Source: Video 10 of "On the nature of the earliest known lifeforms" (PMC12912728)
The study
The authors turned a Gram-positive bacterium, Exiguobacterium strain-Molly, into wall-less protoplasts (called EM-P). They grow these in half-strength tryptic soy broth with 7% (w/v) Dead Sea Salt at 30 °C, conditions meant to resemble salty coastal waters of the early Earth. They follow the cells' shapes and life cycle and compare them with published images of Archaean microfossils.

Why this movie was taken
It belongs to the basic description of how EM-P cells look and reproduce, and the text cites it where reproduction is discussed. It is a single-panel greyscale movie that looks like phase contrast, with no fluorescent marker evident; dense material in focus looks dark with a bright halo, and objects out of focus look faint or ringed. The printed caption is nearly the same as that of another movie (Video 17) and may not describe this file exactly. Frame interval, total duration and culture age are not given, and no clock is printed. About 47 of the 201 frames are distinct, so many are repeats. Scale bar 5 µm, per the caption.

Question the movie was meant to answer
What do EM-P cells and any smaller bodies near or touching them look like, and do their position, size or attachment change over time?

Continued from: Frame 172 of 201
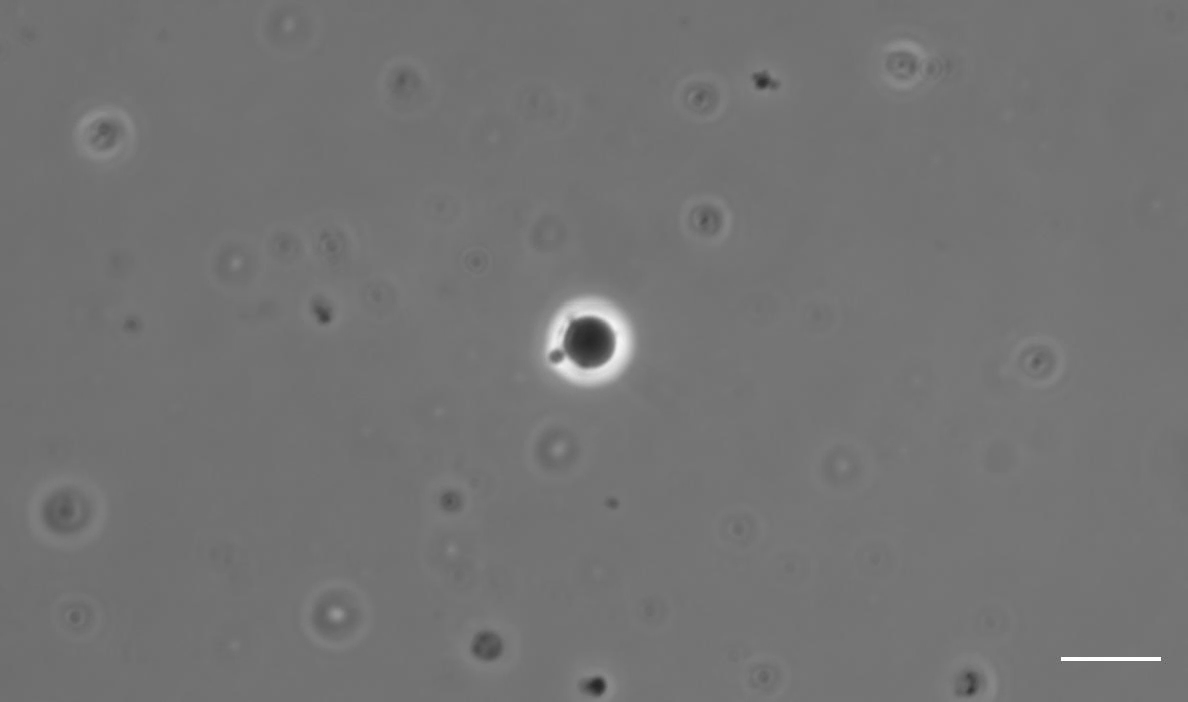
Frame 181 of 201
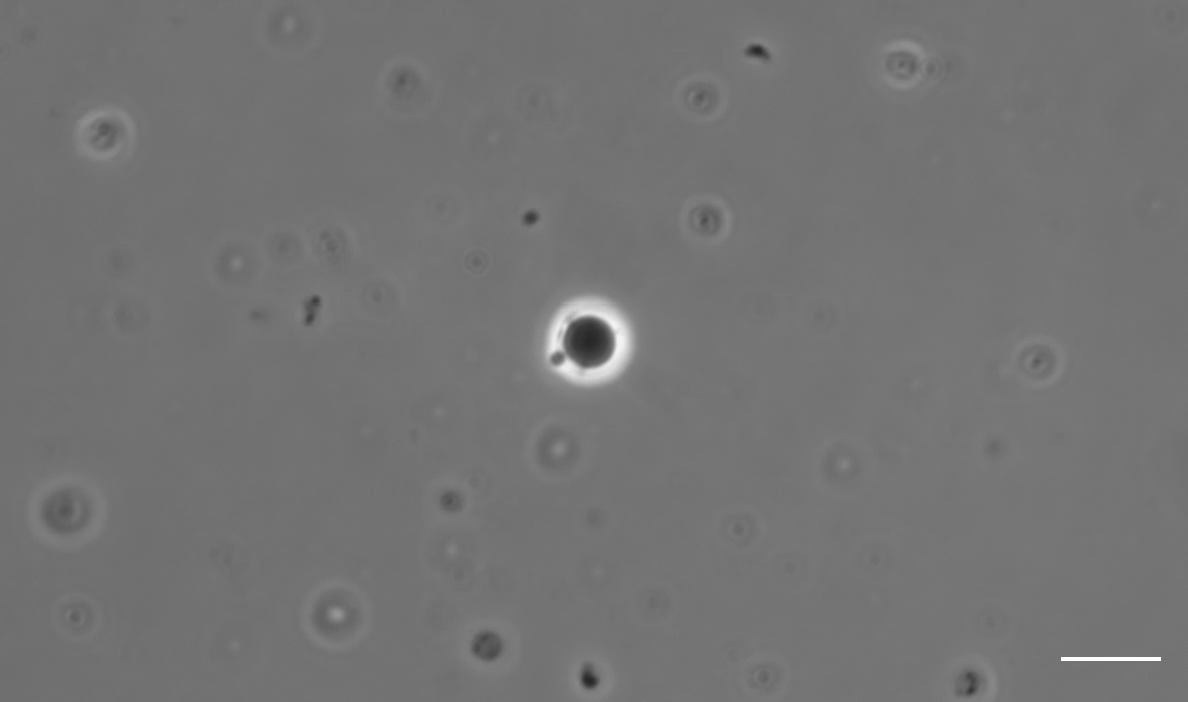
The large cell's former visitor still has its dense contents, which settles what its pale ring meant. The ring shrinks to a smudge almost in place, then becomes a compact dark body as it moves from about 5.9 to 6.9 µm from the cell's centre. Having gone from dense to ringed and back, it was moving vertically rather than swelling or emptying. Conversely, the far left-hand clump that had sharpened fades to a faint ring again.

The dense body at the field's edge and its smaller partner turn together by roughly a quarter-turn. They are therefore probably joined, though a daughter still attached and two stuck bodies would look alike. The branched clump narrows to one dark point, then shows a row of about three bodies, again fitting tumbling. The upper clump drifts about 1.5 µm and turns into a curved bar.

The large cell's companion holds at about 1.8 µm, without growth, a visible neck or release.

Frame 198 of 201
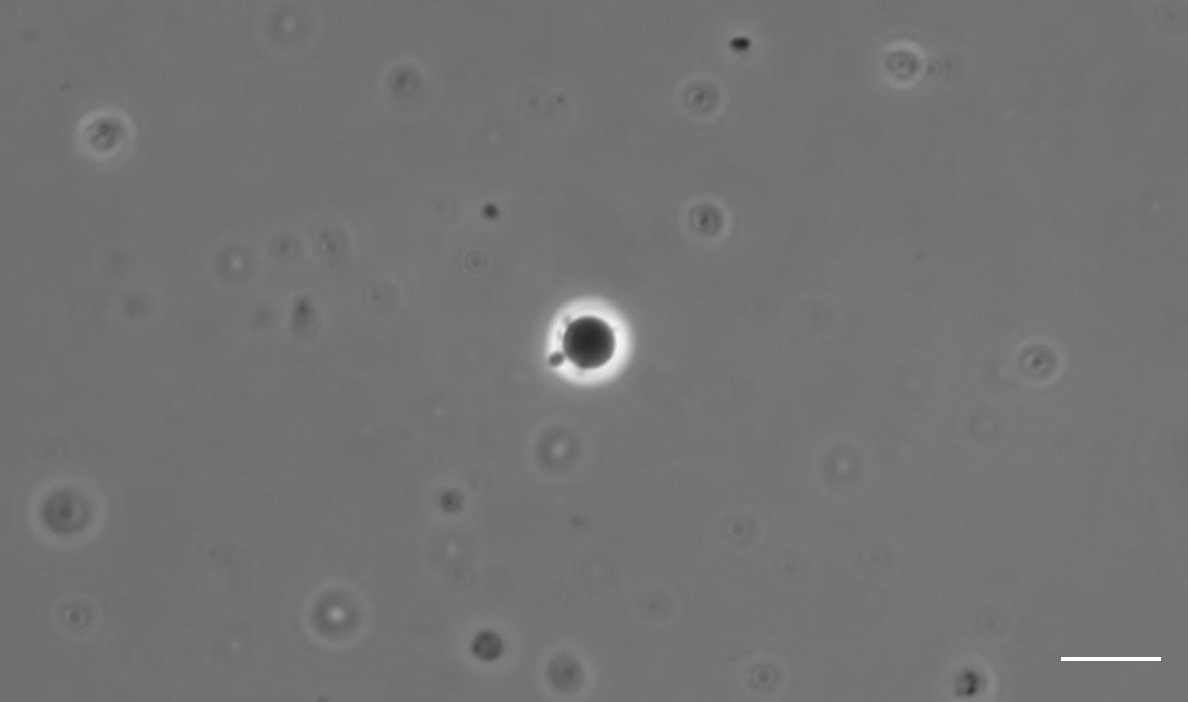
The large cell ends almost as it began, with its companion about 1.8 µm from its centre. Neither shows growth, constriction or release, and the beaded marginal structure persists. The association is therefore stable over this movie, but whether it began by budding or by adhesion is still unresolved.

The former visitor lingers about 6.9 µm from the cell's centre, then moves out to 8.2 µm, compact and dark throughout, as a free body with intact contents would.

The dense body at the field's edge keeps its smaller partner through a slight turn, then swells into a pale oval in which the partner can no longer be made out. The left-hand clump blurs at about the same time. Settled cells keep their appearance, so the microscope was probably not refocused; vertical drift of each is likeliest. Lysis of the dense body cannot be excluded, because it is not seen to darken again. The upper clump tumbles from a bar to a compact form without clearly splitting.

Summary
EM-P cells have no wall, so membrane tension and osmotic balance set their shape and small bodies can bud off or stick on. Over frames 1–198 one dense, intact-looking cell (about 2.5 µm) kept a body of roughly 0.7 µm at its surface. This companion stayed about 1.7–1.8 µm from the cell's centre, rocking a few tenths of a micrometre around the margin, and neither grew nor pinched away. Other marks on the rim turned with it, so much of the rocking is probably the whole cell rotating slightly in place.

Free bodies moved past, tumbling and crossing the focal plane. One came to about 3 µm from the cell's centre by frame 74, backed away by frame 82, and was 8.2 µm away, still dense, at frame 198. It, the upper clump and the branched clump ended 11–13 µm from where they began, and the far left-hand clump about 7 µm, all in broadly one direction while settled cells stayed put. A slow current therefore probably carried them, with Brownian motion on top.

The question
The movie answers this partly. EM-P here includes a smooth, round, dense cell, paler granular spheres settled in place, and submicrometre bodies, alone or in clumps. The companion's position, size and attachment stayed essentially constant (frames 1, 44, 100, 142, 198), even as free bodies drifted past, so it is held, not merely nearby. Free bodies changed position greatly, and their apparent size changed mainly with focus (frames 155–181). One passed near the cell without touching it (frames 74–134), so it does not test whether the surface is sticky. No birth, growth or release was seen, so the movie does not show reproduction or whether the companion arose by budding or adhesion. The unknown frame interval prevents any rates.

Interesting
1. The companion turns with the other rim marks at nearly constant radius. This favours a fairly firm hold on a cell that rocks, though a short tether, a flexible neck or adhesion to fluid membrane could add to it. I am confident it is held, but not how. Photobleaching a membrane dye and a cytoplasmic protein in the companion would test continuity; pulling with optical tweezers would reveal a tether.

2. A thin, intermittently beaded structure persists on the same side of the cell. It could be a membrane strand, a row of tiny daughters, or adhering debris. EM-P is reported to make external strings of daughters (PMC12349896), another movie of this study (Video 11) shows beaded strands beside a large cell, and Listeria L-forms carry vesicles on membrane strands (PMC5123018), but nothing here shows this one forming. I am fairly sure it exists and unsure what it is. Membrane and DNA dyes with z-stacks, then cryo-electron tomography, would distinguish these.

3. Free clumps keep about three or more lobes while drifting and tumbling, so their bodies are probably bonded. They could be incompletely separated daughters or aggregates. I am moderately confident of bonding, not of origin. Mixing two differently labelled cultures would help: mixed clumps would indicate aggregation, while single-label clumps would favour shared birth.

